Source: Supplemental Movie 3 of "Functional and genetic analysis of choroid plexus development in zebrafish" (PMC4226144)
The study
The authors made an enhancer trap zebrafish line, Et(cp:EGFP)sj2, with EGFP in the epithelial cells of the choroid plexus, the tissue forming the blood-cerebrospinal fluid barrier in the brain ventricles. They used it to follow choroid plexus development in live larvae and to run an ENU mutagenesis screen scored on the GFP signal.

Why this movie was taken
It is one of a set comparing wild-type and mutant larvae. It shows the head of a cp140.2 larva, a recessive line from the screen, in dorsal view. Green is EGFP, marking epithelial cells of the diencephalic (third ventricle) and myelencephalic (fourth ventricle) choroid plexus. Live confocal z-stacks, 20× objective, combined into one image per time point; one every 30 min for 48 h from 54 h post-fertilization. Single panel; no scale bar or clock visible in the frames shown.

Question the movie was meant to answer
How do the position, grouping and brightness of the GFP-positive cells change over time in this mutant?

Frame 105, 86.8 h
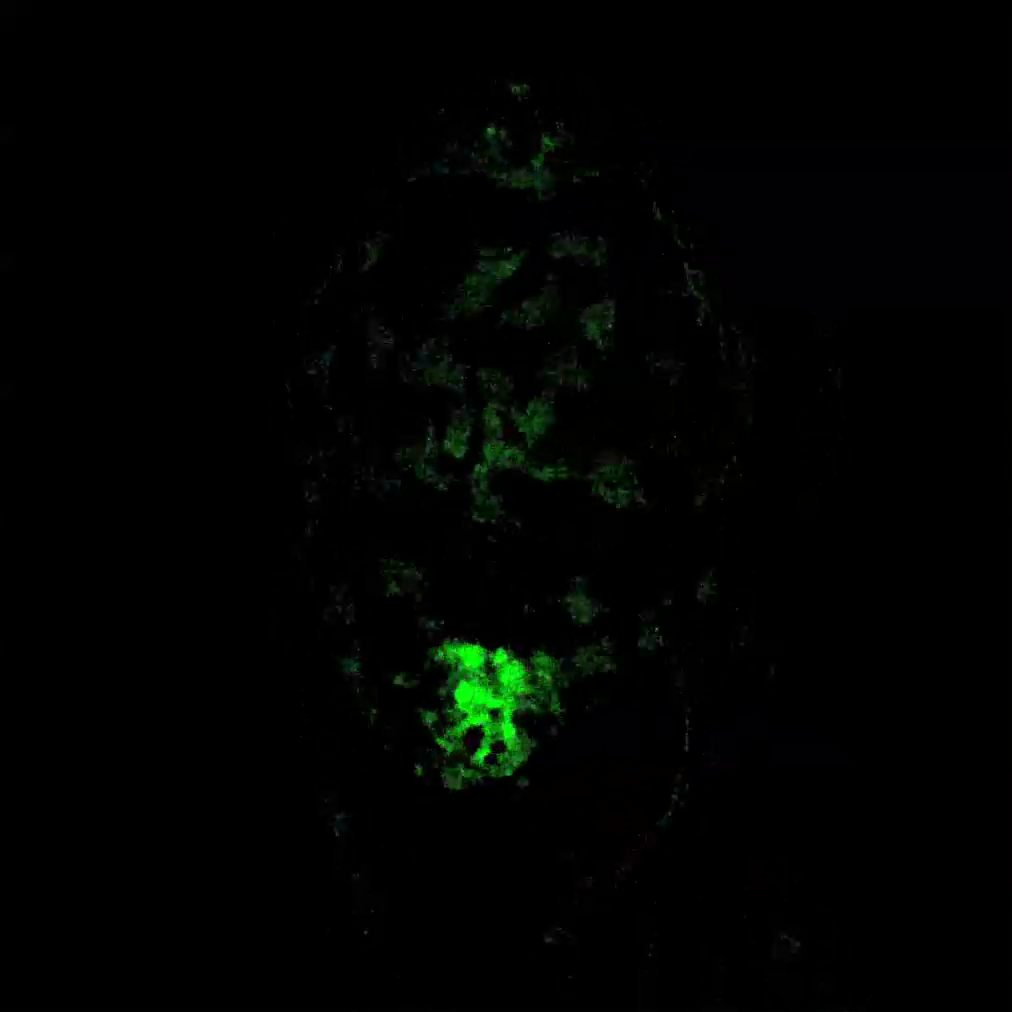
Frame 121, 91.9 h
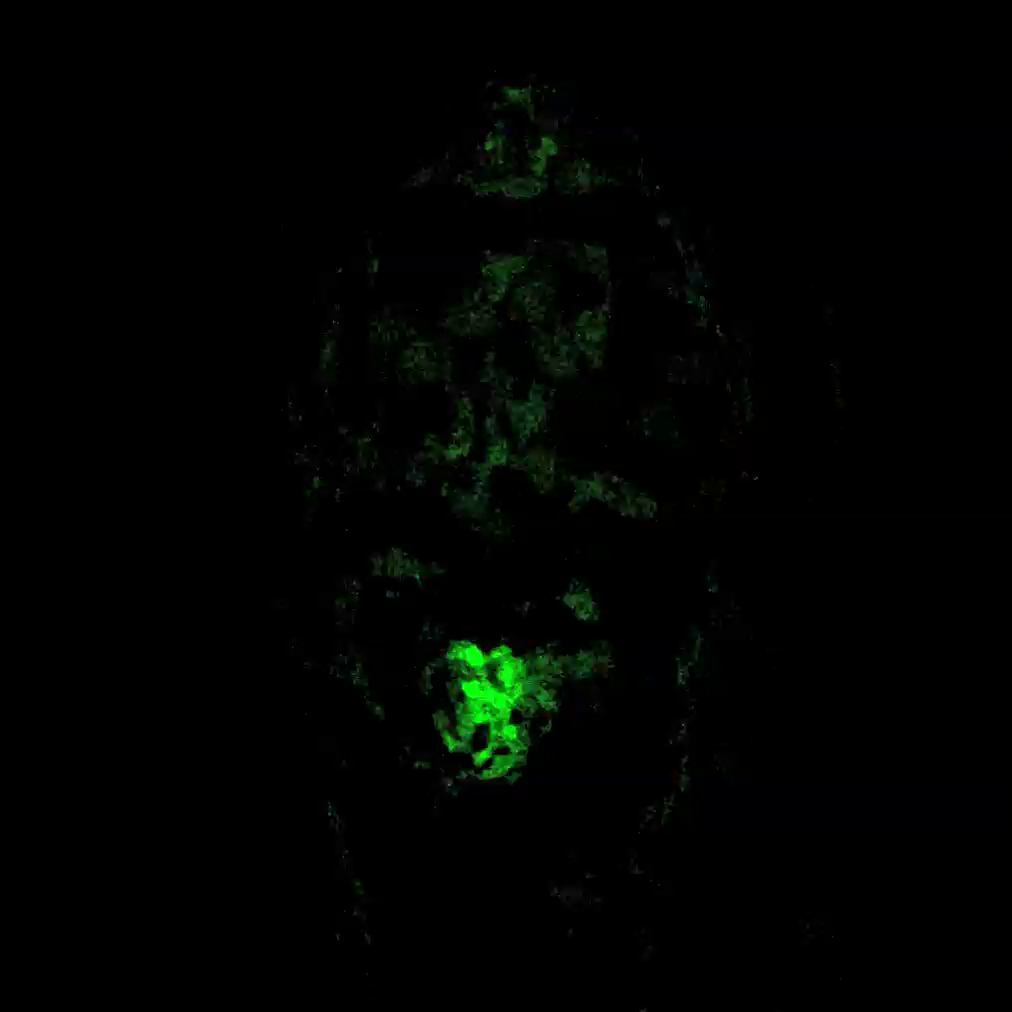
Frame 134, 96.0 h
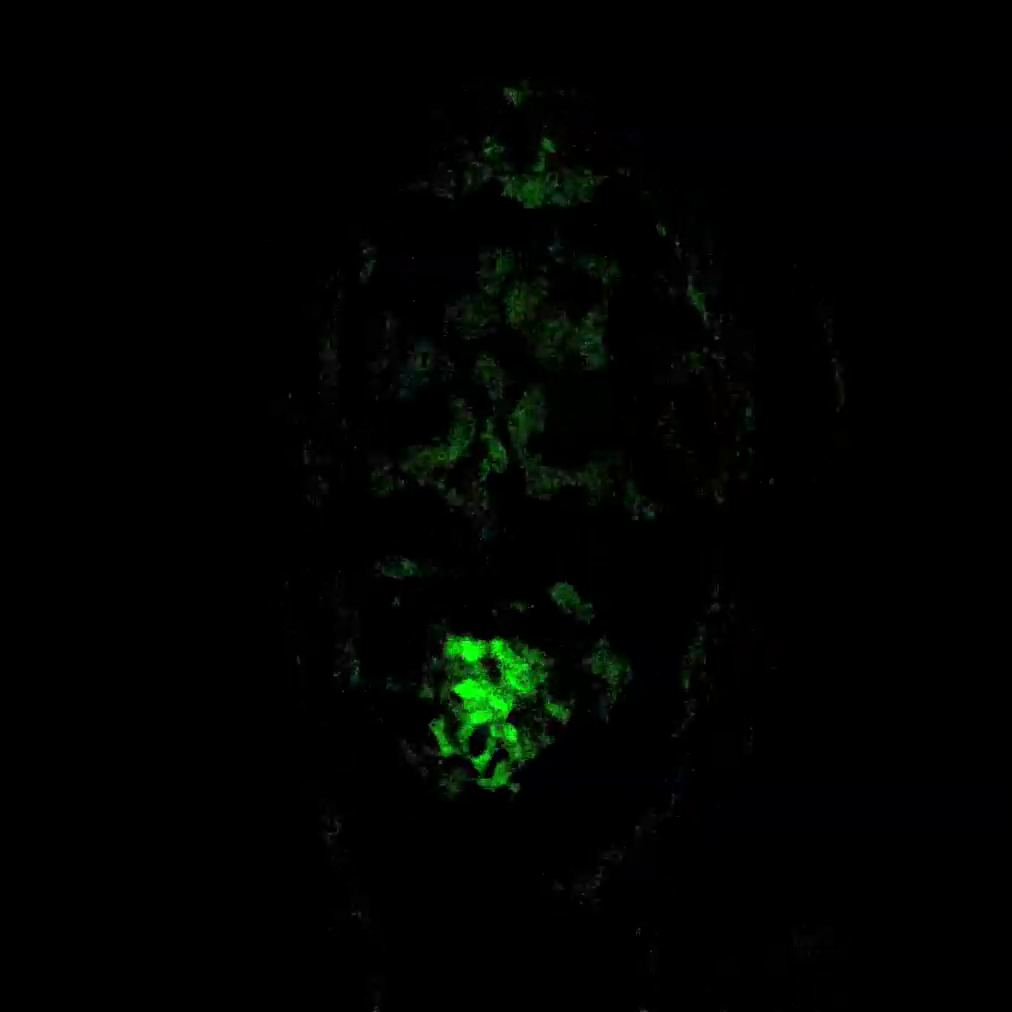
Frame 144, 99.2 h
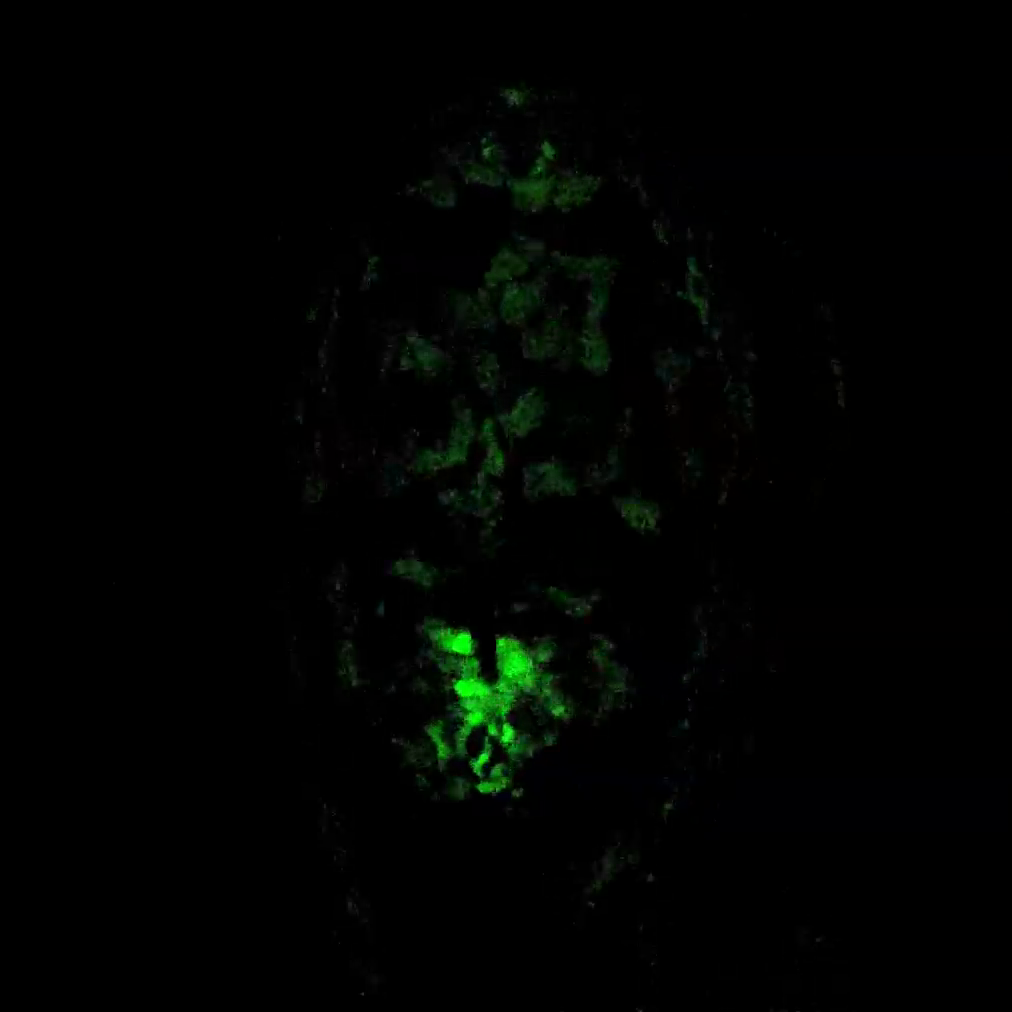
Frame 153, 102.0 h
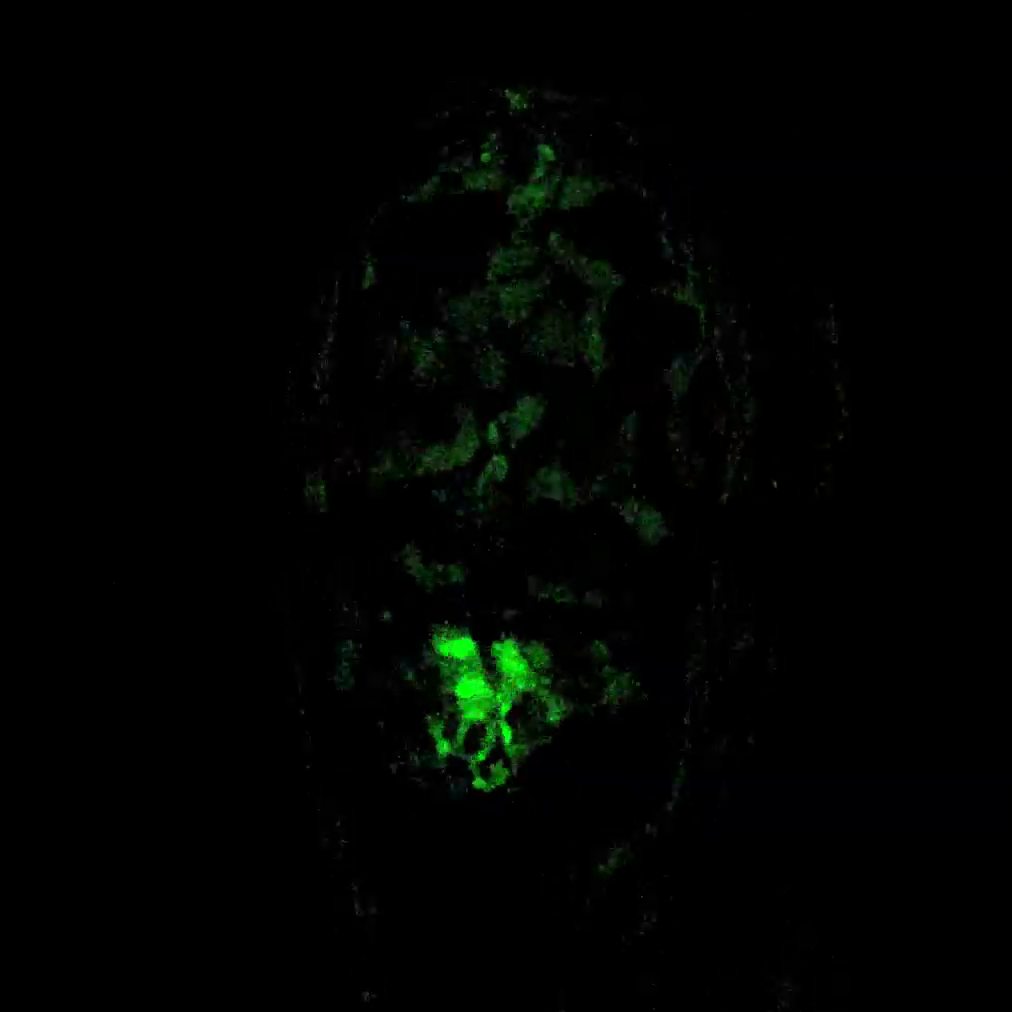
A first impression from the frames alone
The front cleft appears to start as an enclosed gap that lengthens, opens at the head-side margin and then cuts into the core. Seen: from about 86.8 h a notch or small gap lies behind the front margin. Around 92-96 h it is an enclosed dark hole. It becomes a slit by 97.6 h, loses its front bridge by 99.2 h, and then narrows and slants caudally through the formerly joined core by 102 h. The background predicts gathering into a compact cluster, so a late split reverses the expected direction. Inference: a weak seam between left and right cell groups may give way as the ventricle grows, or a midline fold may deepen. A midline vessel or pigment cell lying over continuous epithelium could look the same, and the straight early edges keep that possible.

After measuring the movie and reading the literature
A late front notch in a mutant choroid plexus
In the one cp140.2 mutant zebrafish larva filmed, a dark gap between the left and right front lobes of the hindbrain choroid plexus opened, closed and reopened over about 12 hours, and one green channel cannot show whether the tissue itself split.

What cannot be tested comes first. There is one cp140.2 movie, one GFP channel and fused images. No stack, vessel marker, junction marker, ventricle dye or sibling is available, so the cause of the gap is untested and the claim covers one larva.

The hindbrain choroid plexus forms as scattered roof cells gather at the midline, and the paper reports a compact structure by about 72 h without later change in shape. A gap opening after 96 h runs against that direction.

The gap is in the pixels. Between the left and right front lobes GFP falls from 139 at frame 129 to 52, 28 and then 4 at frame 139 (97.6 h), and stays near background to frame 152. Outline notch depth is then 45-54 px, against 5-11 px at five earlier frames; frame 117, an earlier opening, is 29 px. Total brightness does not drop.

Three parts of the first description fail. The gap opened at frames 117-120, was bridged from 121 and reopened by 139; the re-bridging coincides with a whole-image jump. It does not cut the core, which dims by roughly half and partly recovers. The lobes end slightly farther apart, not closer.

The same event is seen in 0 of 5 other movies. One of two wild-type movies has a groove between front lobes, but it stays GFP-filled (valley/lobe at least 0.45), and the other becomes solid. The cp79.6 larva has no such groove, cp9.6 has an enclosed hole, and cp151.2 a far broader V beside an enlarging dark space.

A vein was an attractive cause, because the dorsal longitudinal vein reaches the plexus at the midline. The test went mostly against it: the wild type shows the dark track without an open cleft, and none can be traced in the mutant. I now put it at 0.1.

I prefer irregular gathering, at 0.45: a patchy two-lobed sheet with a thin bridge gained and lost, as other holes in the same plexus suggest. True separation stands at 0.2, because the lobes do move apart. A focus-fusion artefact stands at 0.15, because the Methods state enhanced depth of focus. Pigment is unlikely after PTU.

The source paper already calls this mutant's plexus dispersed and irregularly shaped; its Fig. 7E' cannot resolve a cleft. What remains new is the time and place of one opening in one larva.

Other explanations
(a) True separation or deepening fold of left and right epithelium, about 0.2. For: lobe peaks 23-31 rising to 35-48 px, right lobe front moving headwards (y 658 at frame 129, 638 at 144); cp151.2 (1 larva) forms a wide front V, notch 60 to 95 px, beside an enlarging dark space. Against: core stays joined; ventricle size was not measured in this larva.
(b) Projection artefact as sole cause, about 0.15. Time-lapse images are smoothed and fused by enhanced depth of focus, which selects sharp planes (established knowledge). For: blocky edges, frame-121 jump. Against: graded fall (139, 52, 28, 4) and background level at all sampled frames 139-152. May still explain the earlier flicker.
(c) Overlying or indenting midline vein, about 0.1. For: literature places the dorsal longitudinal vein and often a midline branch on the plexus; Fig. 6A shows a midline vessel reaching the front of a 4-dpf plexus; the dark track in wild-type Video2 arrives at x about 453-468, near the groove. Against: that wild type has the vein track but no open cleft, Fig. 6A GFP shows a compact plexus, and cp140.2 circulation is faint. In the mutant the area ahead of the cleft is at background, so no vein track could be traced.
(d) Pigment, about 0.05: Methods state PTU treatment of imaged embryos.
(e) Death or GFP loss of a few bridging cells, about 0.05: brain cell death is listed for this mutant; no debris noticed, cells not resolved.

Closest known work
Nearest: PMC4226144 (source, opened in part), which already reports a dispersed, irregularly shaped plexus in cp140.2. What is left as new is only the timing and place of one front opening in one larva.
PMC2528000 (Bill 2008, passages opened): plexus cells coalesce at the midline, not all are labelled, and the dorsal longitudinal vein bifurcates there, most commonly with a third midline branch of variable layout. Same organ and ages; no epithelial cleft in the passages read.
PMC2525818 (Garcia-Lecea 2008, passages opened): coalescence between 72 and 144 hpf beneath the vein's branching point; no late split in the passages read.
PMC7840183 (Parab 2021, passages opened): same GFP line; vessel study; no cleft in the passages read.
PMC8786916, PMC13078597, PMC12365138 and PMC4231874 were seen as search results only, not opened.

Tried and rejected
Could not be run: reslices of the z-stacks, junction or vessel labels, ventricle size, genotyped siblings or a second cp140.2 larva.
Vein test: run and came out mostly against the vein as cause. Wild-type Video2 has the dark track at x about 453-468 leading to the plexus without an open cleft; in the mutant no track can be traced. I lowered the vein from preferred cause to 0.1.
Same groove ratio in all six movies: cp140.2 reaches 0-0.1; Video2 0.45-1; Video1 0.26-0.9; cp79.6 mostly 0.7-1; cp9.6 0.27-1 (an enclosed hole); cp151.2 reaches 0-0.1 in its wide V. The ratio takes the darkest point near the centre, so low values in Video1 and cp9.6 can be any gap; it also depends on clipping.
Dimming: rejected. Duplicate frames: present, timing intact. Whole-image jump: at 137-139 the cleft box changed 0.35, rear 0.21, midbrain 0.29; at 120-121 all changed (0.32, 0.37, 0.47), so the re-bridging at 121 is the weaker step.
Thresholds 60, 90 and 120: the late opening holds at all three; earlier states do not. Solidity and hole counts were too variable to use. A search for a midline split found no report of one. Video7 was not opened (five-movie limit).

